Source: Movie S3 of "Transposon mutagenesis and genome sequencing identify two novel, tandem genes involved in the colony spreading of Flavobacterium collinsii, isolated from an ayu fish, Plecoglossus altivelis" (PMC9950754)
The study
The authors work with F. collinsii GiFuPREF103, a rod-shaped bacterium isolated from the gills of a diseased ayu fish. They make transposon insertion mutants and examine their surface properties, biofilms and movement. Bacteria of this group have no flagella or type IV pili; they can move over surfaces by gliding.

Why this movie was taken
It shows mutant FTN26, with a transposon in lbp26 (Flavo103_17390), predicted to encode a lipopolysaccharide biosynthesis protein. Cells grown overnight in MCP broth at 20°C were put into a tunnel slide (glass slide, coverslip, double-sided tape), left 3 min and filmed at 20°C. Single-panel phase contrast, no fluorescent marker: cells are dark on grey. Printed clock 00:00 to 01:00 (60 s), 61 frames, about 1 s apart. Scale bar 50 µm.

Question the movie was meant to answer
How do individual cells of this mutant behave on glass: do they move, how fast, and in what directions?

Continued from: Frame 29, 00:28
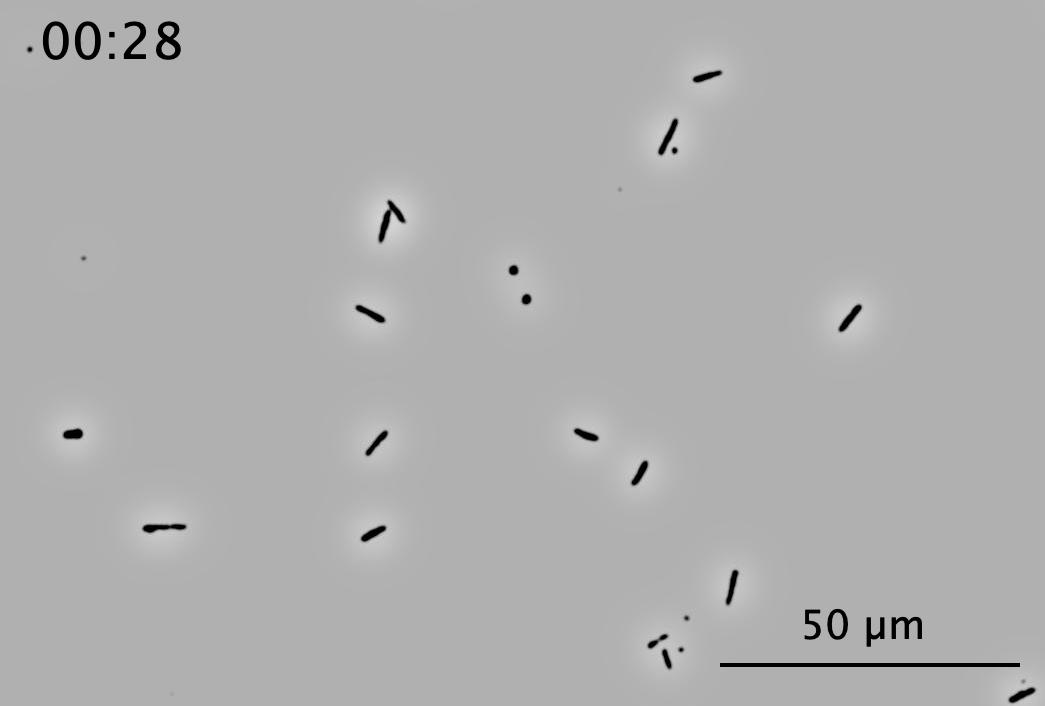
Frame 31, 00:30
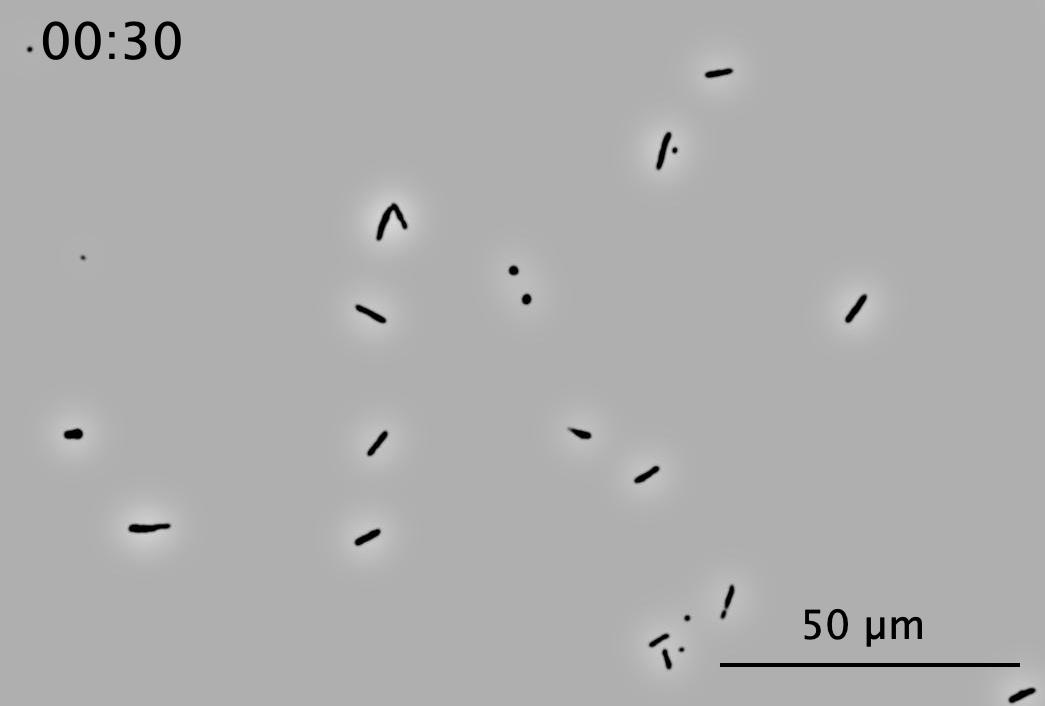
FTN26's gliders settle into steadier runs while others lose grip at one end. The lower top rod leaves the small round body behind at about 1 µm/s, turning by less than 10° and leaving it unmoved, so the delay was temporary. The rod nearing the bottom cluster and the lower-left long rod hold about 1.2 µm/s; the topmost and far-right rods about 1. The long rod's former neighbour, stalled for eight seconds, backs up along its axis by about 1.2 µm.

Right of centre, one rod stays oriented for a second, then turns some 25–30° around its nearly fixed lower pole. Its neighbour creeps about 1 µm while its leading end tapers and pales, probably lifting off the glass; fewer engaged adhesins could explain its slower pace.

In the upper-left V, small slides of both rods bring their poles tip to tip, so this hinge-like shape comes from contact, not division. A gap opens near the bottom-bound rod's leading pole while one in a cluster rod closes, both too fast for division. The long rod's narrowing mostly disappears again, weakening that reading too.

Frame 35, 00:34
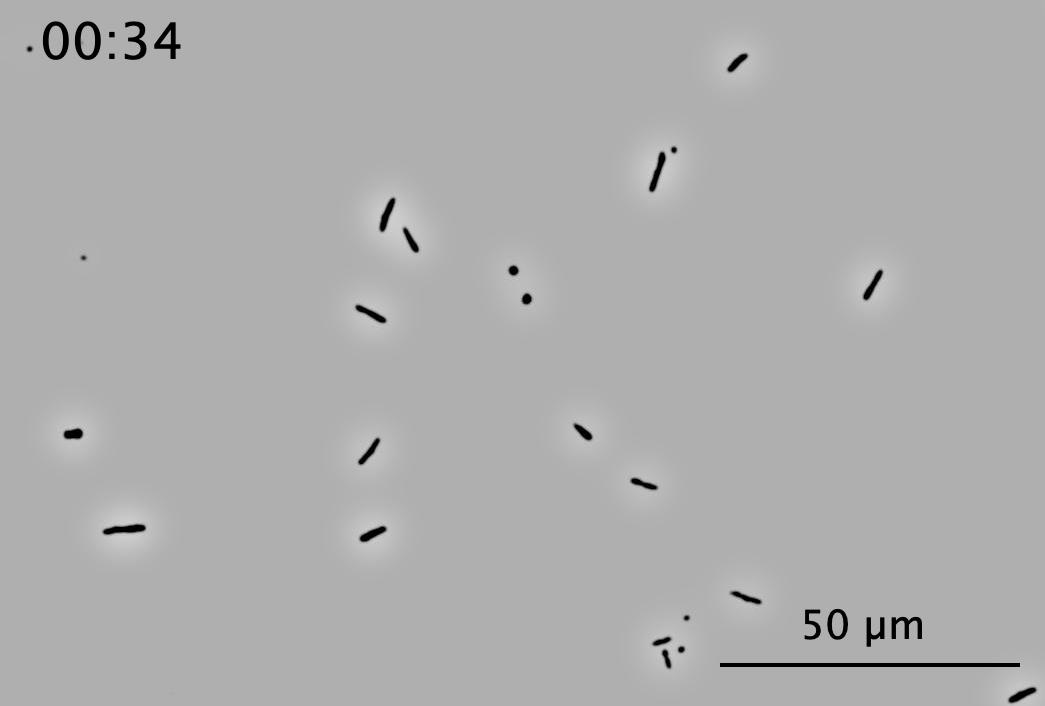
Several FTN26 cells lose traction except at one pole and swing there, while others keep gliding. The lower rod of the central-right pair flips about 180° in the first second, so its body lies on the opposite side of an almost unmoved pole. It swings roughly 140° in the next second, then rests. Adhesins probably hold only that pole while motor drive or Brownian motion sweeps the body.

The bottom-bound rod advances about 1 µm, stalls short of the cluster, then swings roughly 105° around its trailing pole in the last second. The topmost rod, after gliding at about 1.2 µm/s, also turns 25–30° near its rear.

The upper-left V opens cleanly as its right-hand rod slides away at about 1.1 µm/s; the other backs off by roughly half a micrometre, then resumes its earlier course at 0.8–1 µm/s, confirming contact rather than division. The former's pale gap lasts one second, when small spots also fade, so a focus change may contribute. The far-right and long rods still glide, at about 1.2 and 1.0 µm/s.

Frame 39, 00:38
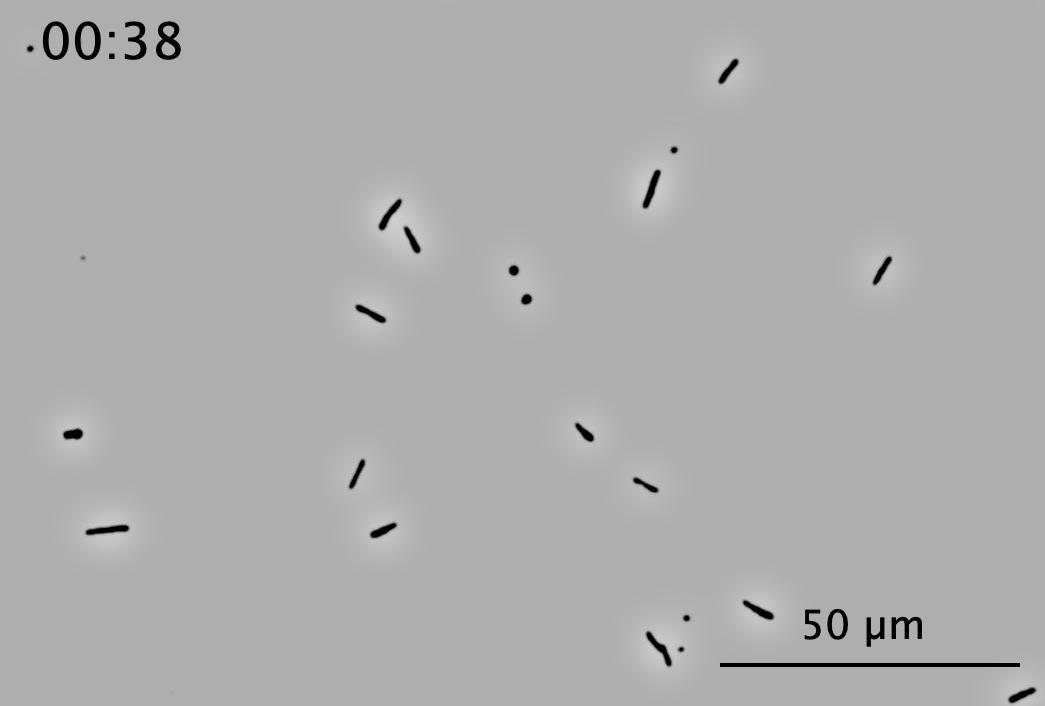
FTN26 rods change speed independently while at least one tips up off the glass. In the bottom cluster, the upper rod shortens, becomes a compact dark body for about a second, then lies down again at a new angle with one end against its neighbour. Standing briefly on one gripped pole is the likeliest explanation, and it strengthens the upright-rod reading of the round bodies, although those stay fixed. The new bent outline comes from contact, not division.

The lower-left long rod glides at about 1.2 µm/s for 2 s, then nearly stalls. Over the same last 2 s, the lower of the two rods to its right leaves its stall and reaches about 1.2 µm/s, while the upper slows from 1.5 to 0.6. Such opposite changes argue for separate switching of adhesin grip in each cell rather than a shared change in flow.

The lower top and far-right rods keep about 0.7 µm/s. The central-right pair hardly moves, and a one-second gap in its lower rod closes, too quickly for division.

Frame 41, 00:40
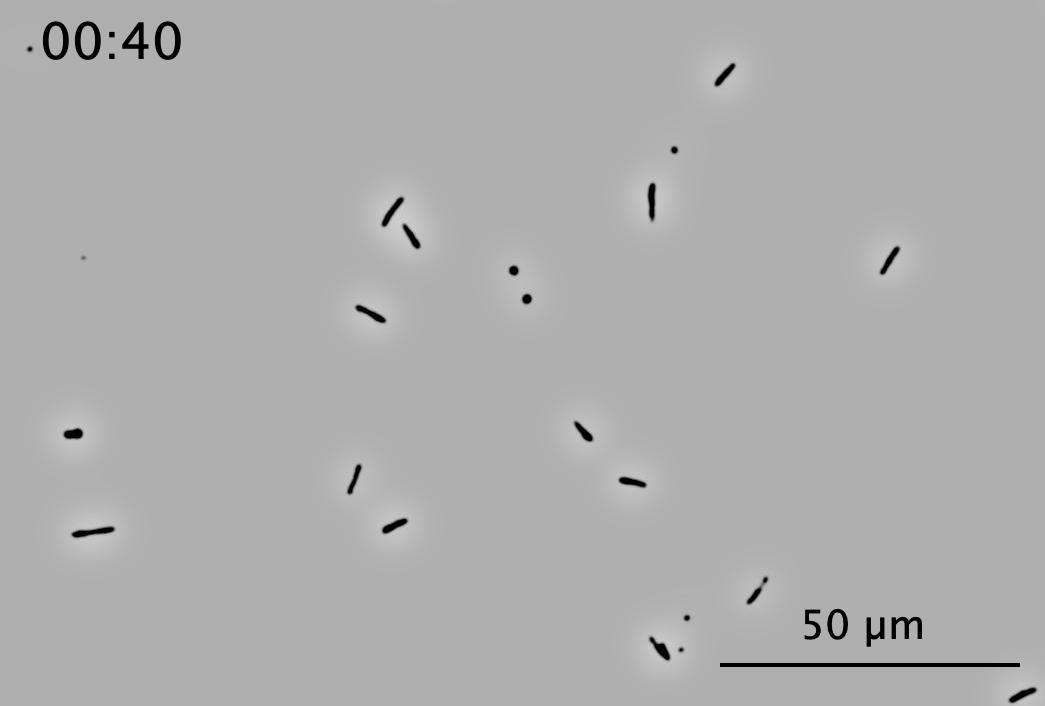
FTN26 cells regain and lose grip independently. The lower rod of the central-right pair, which had rested after its pole-anchored swings, glides about 1.5 µm in the first second and 0.7 µm in the next. It turns some 15° toward its nearly motionless partner, so adhesins probably hold more of its body again.

Beside the bottom cluster, the rod that swung earlier pivots once more: about 25° in the first second and nearly 60° in the second, with its pole nearest the cluster almost fixed. A pale gap appears toward the free end, probably because that end is tilting off the glass. Motor drive or Brownian swinging remains possible.

The cluster's two rods shorten into one thicker outline, which suggests overlap or tilting rather than fusion.

The lower top rod glides at about 1 µm/s while curving some 20°, the far-right rod at a similar speed. The long rod recovers from its stall to about 1.5 µm/s, then slows again, so its motor was still working. Round bodies and the stout cell stay fixed.

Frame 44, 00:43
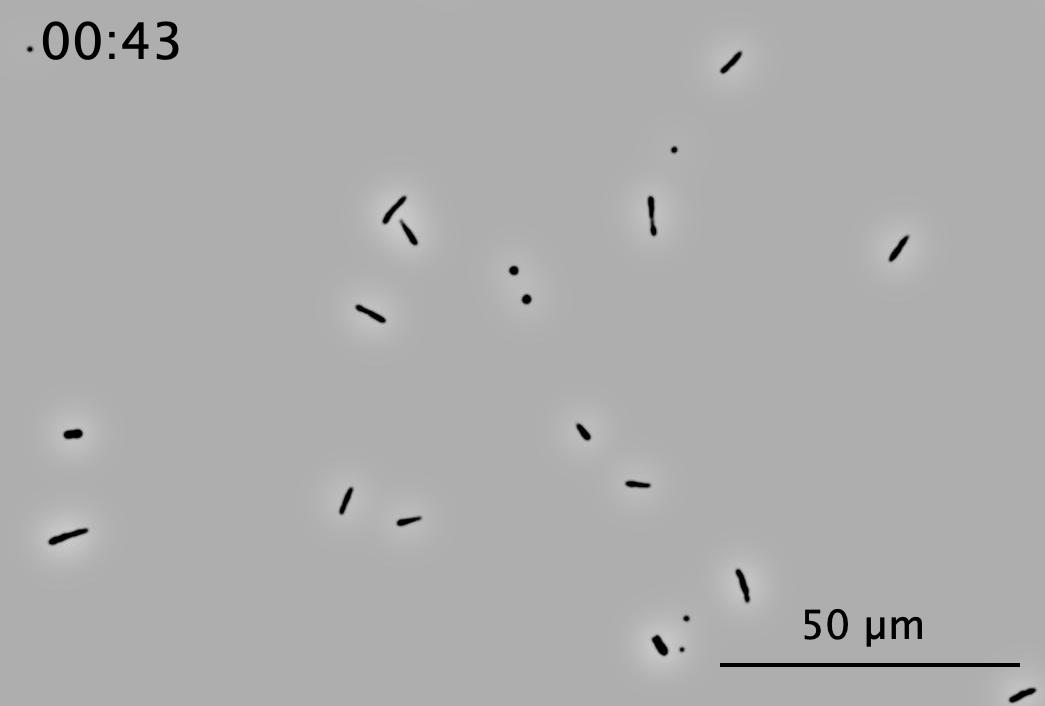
FTN26 keeps switching direction and grip cell by cell. The lower rod of the central-right pair slides about 1.3 µm onward in the first second, then reverses and returns at 0.8 and 1.4 µm/s without turning end over end. Its motor therefore drives it either pole first, probably as oppositely moving adhesins take over the grip. Its partner stays put but shortens, probably tilting up.

The topmost rod reverses twice: it turns back on its earlier course, glides for two seconds at about 1.5 µm/s, then slips back some 0.7 µm along its axis in the last.

Beside the bottom cluster, the pivoting rod swings another 40° and then 15° around the same pole before resting. Its pale gap closes as it swings, which favours a tilted free end over division. The cluster remains one compact outline.

The long rod reaches about 2 µm/s, then halves its speed while turning some 10°. The two rods to its right still separate, both accelerating, to about 1.6 and 0.9 µm/s. The far-right and lower top rods average about 0.8, the former mostly in one burst.

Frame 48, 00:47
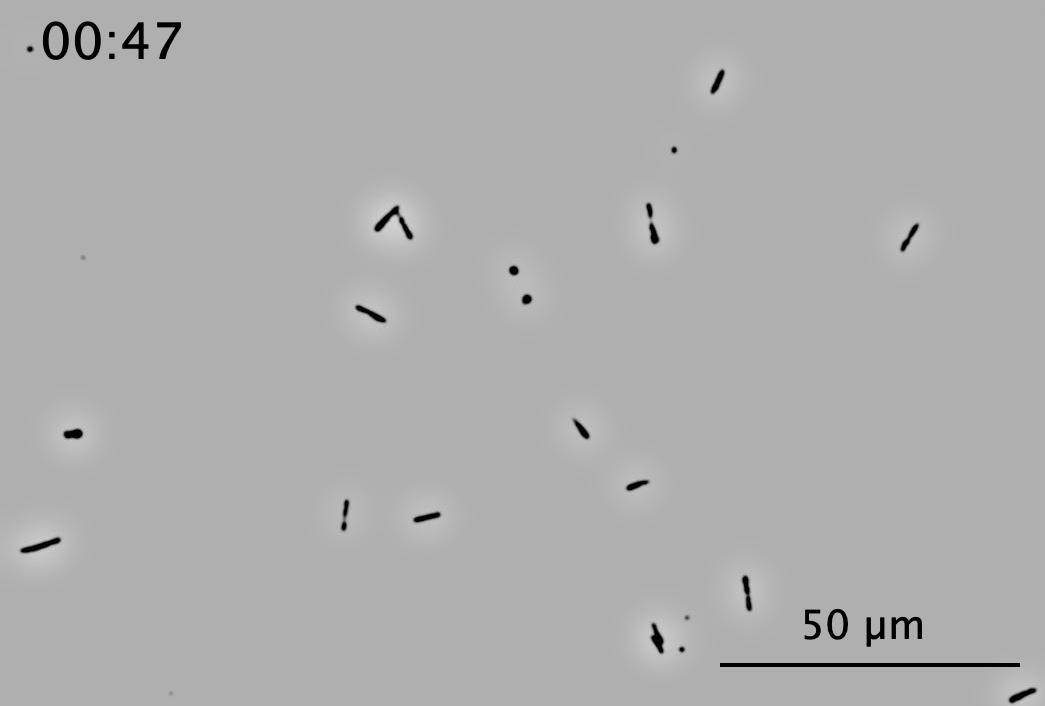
FTN26 cells keep regaining and losing drive on separate schedules. The topmost rod continues along its reversed course at 0.9–1.4 µm/s, turning about 20° in the last second, so its change of direction was a true reversal. The far-right rod waits a second, then reaches about 1.1. The long rod averages 1.2.

At the upper left, one rod slides backward at 0.6–1 µm/s for 3 s, then halts as the other starts forward and their poles meet, forming a new contact V. The lower rod of the central-right pair advances about 1 µm and returns while rotating some 20°, probably another change of adhesin grip.

The bottom cluster's compact outline opens into two crossed rods in the last 2 s, confirming overlap rather than fusion. Beside it, the former pivoter creeps at about 0.4 µm/s.

The two rods right of the long rod both slow after two faster seconds, one of them almost to a stop. Several rods show pale gaps together by the end, so a small focus shift may add to tilt; division is not needed.

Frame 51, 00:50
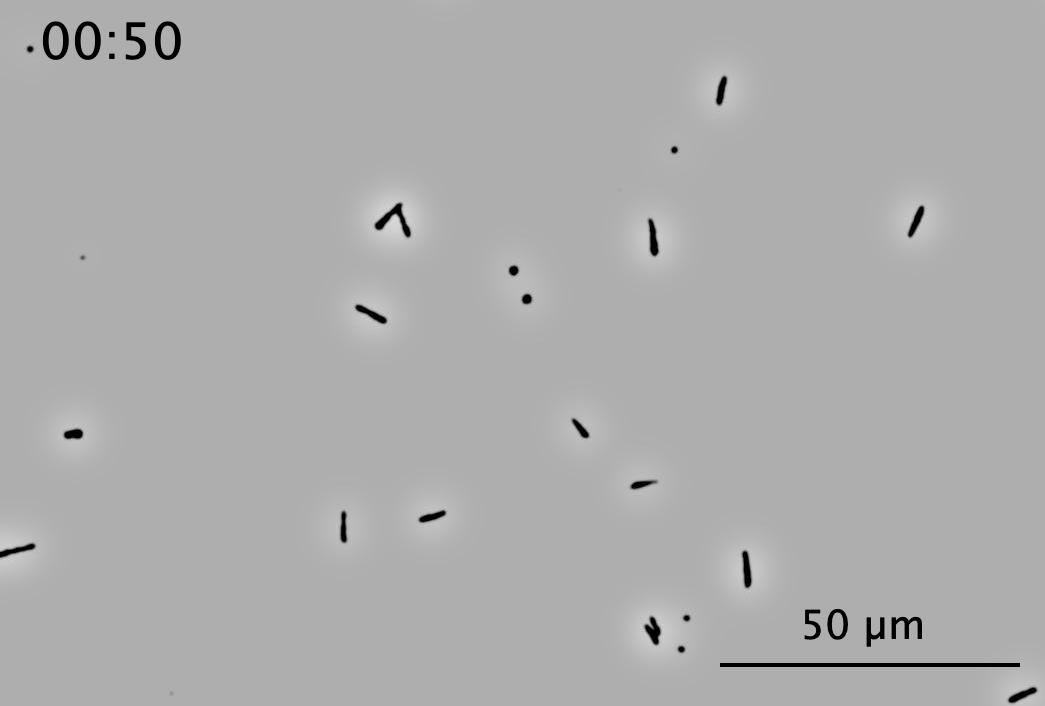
The former pivoter beside the bottom cluster regains full traction and reverses: after creeping the other way at about 0.4 µm/s, this FTN26 rod glides nearly straight away from the cluster at 1.0–1.5 µm/s for all three seconds. Adhesins probably now grip along more of its body, and its pale gap closes within the first second, which again favours tilt over division.

The cluster's two rods shift until they lie briefly side by side with a clear gap, then overlap again. This confirms two independent cells.

Other cells change speed separately. The long rod quickens slightly, to about 1.4 µm/s, as it starts to leave the field, with a midbody gap lasting one second. The topmost rod and the lower central-right rod move little for two seconds, then advance roughly 1–1.3 µm in the last; the latter's leading tip thins, probably lifting. The far-right rod does the reverse, peaking near 1.5 µm/s before almost stalling. The upper-left V holds still, with both of its gliders stopped.

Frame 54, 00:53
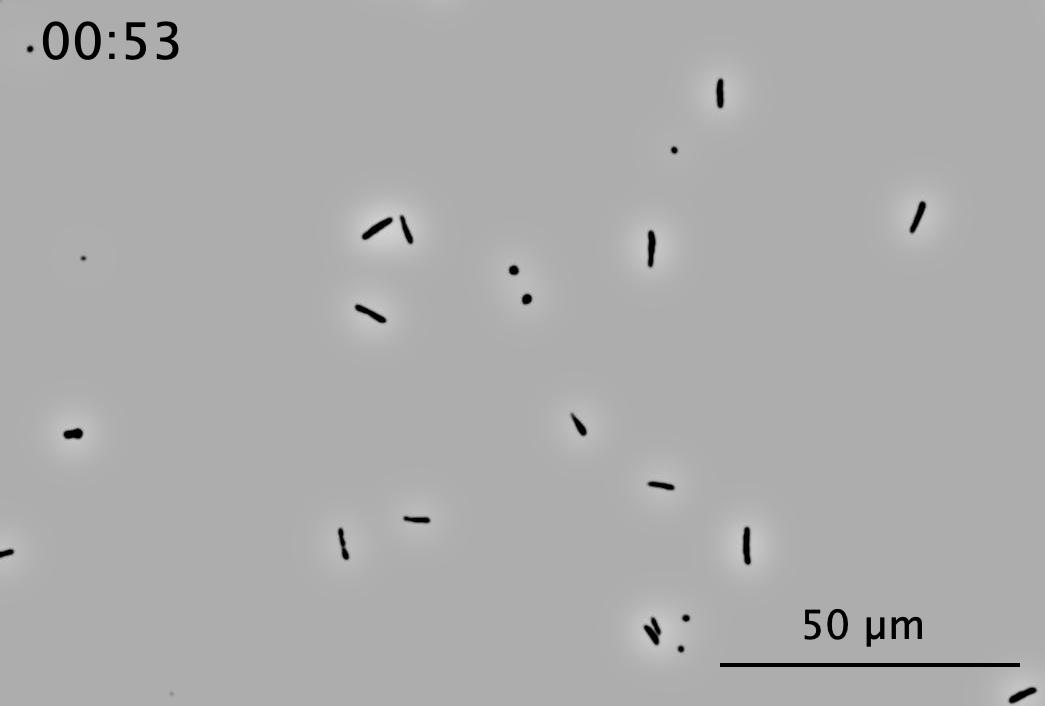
FTN26 again shows grip shrinking to one pole. The right-hand rod of the lower-left pair, which had slowed earlier, swings about 65–70° in one second and nearly 100° in the next around the pole facing its neighbour, until its body lies on that pole's other side, then creeps only about 0.5 µm. Its outline is shortest mid-swing, probably from tilt. Motor drive or Brownian swinging could turn it. Its neighbour keeps gliding at 0.7–1.2 µm/s.

The upper-left V comes apart as its left rod backs out at about 1 µm/s and the right one slides away mainly in the last second, so the contact again held neither cell.

The lower central-right rod glides at about 1.4 µm/s for two seconds, then slows to 0.5, while its thin zone shifts from leading tip to midbody to rear and vanishes. Changing tilt explains this better than division.

The former pivoter sustains about 1.3 µm/s; the topmost rod creeps for two seconds, then reverses by about 0.7 µm. The clustered rods and round bodies stay put.

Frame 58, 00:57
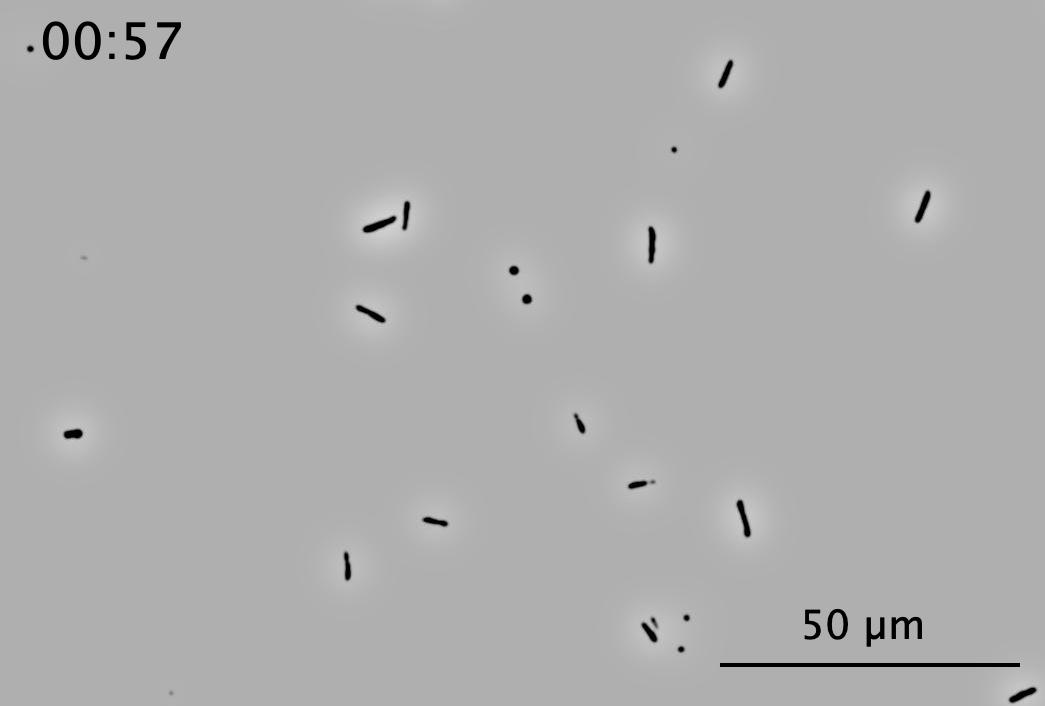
One FTN26 cell now swings through more than a half-turn across another. The right rod of the former upper-left V slides about 1 µm away by 00:55, then sweeps roughly 140° and 75° in successive seconds around its nearly fixed upper pole, passing through overlap with its neighbour's tip before pointing the opposite way. Adhesins probably hold only that pole; motor drive or Brownian motion could turn it. The neighbour shifts only about 10–15°.

Two other gliders reverse. The lower central-right rod stalls for a second, then slides back the way it came, accelerating to about 1.6 µm/s. Its pale gap moves from midbody to rear, again fitting tilt better than division, although gaps in several rods may include a focus shift. The lower top rod, after a long one-way run, stops and creeps back about 1 µm.

The lower-left pair's pivoter regains traction, gliding away from its neighbour and reaching about 1 µm/s. The bottom cluster's former pivoter slows from about 1.7 to 0.5 µm/s while the far-right rod speeds up. The topmost rod resumes gliding, then turns 35–40° around its rear pole. The long rod leaves the field. The round bodies and stout cell stay fixed.

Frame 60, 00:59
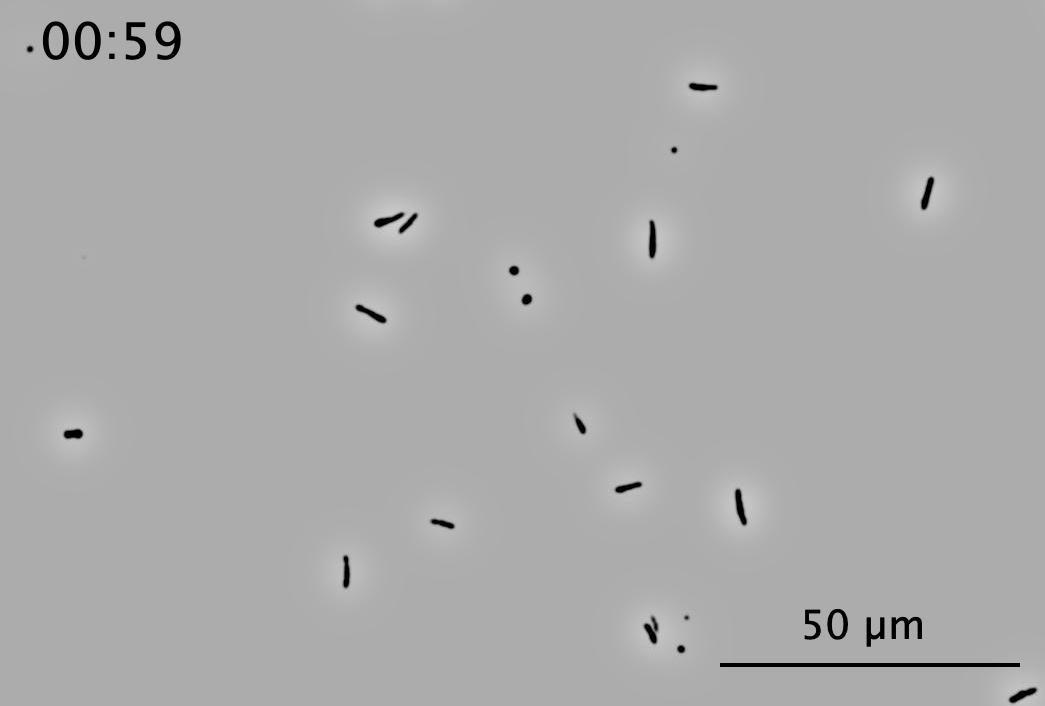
At the end of the minute, FTN26 cells still alternate between gliding and pole-anchored turning. The topmost rod swings about 110° in a second around its nearly fixed lower pole, then creeps about 0.5 µm. In the upper-left pair, the left rod glides at about 1.2, then 0.6 µm/s toward its neighbour, which turns some 40° about its lower end. The neighbour may be continuing its own pivot, although a push on contact is possible.

The lower central-right rod slows from about 1.3 to 0.7 µm/s and its rear gap closes, again favouring tilt over division. The lower-left pair's right rod nearly stalls just as its partner starts moving, while the far-right rod holds 1.1–1.3 µm/s.

Overall, disrupting lbp26 leaves gliding intact on glass, commonly at 0.5–1.1 µm/s while cells move, in all directions, with independent stalls, reversals and pivots. This movie alone cannot show whether grip or speed differs from wild type.

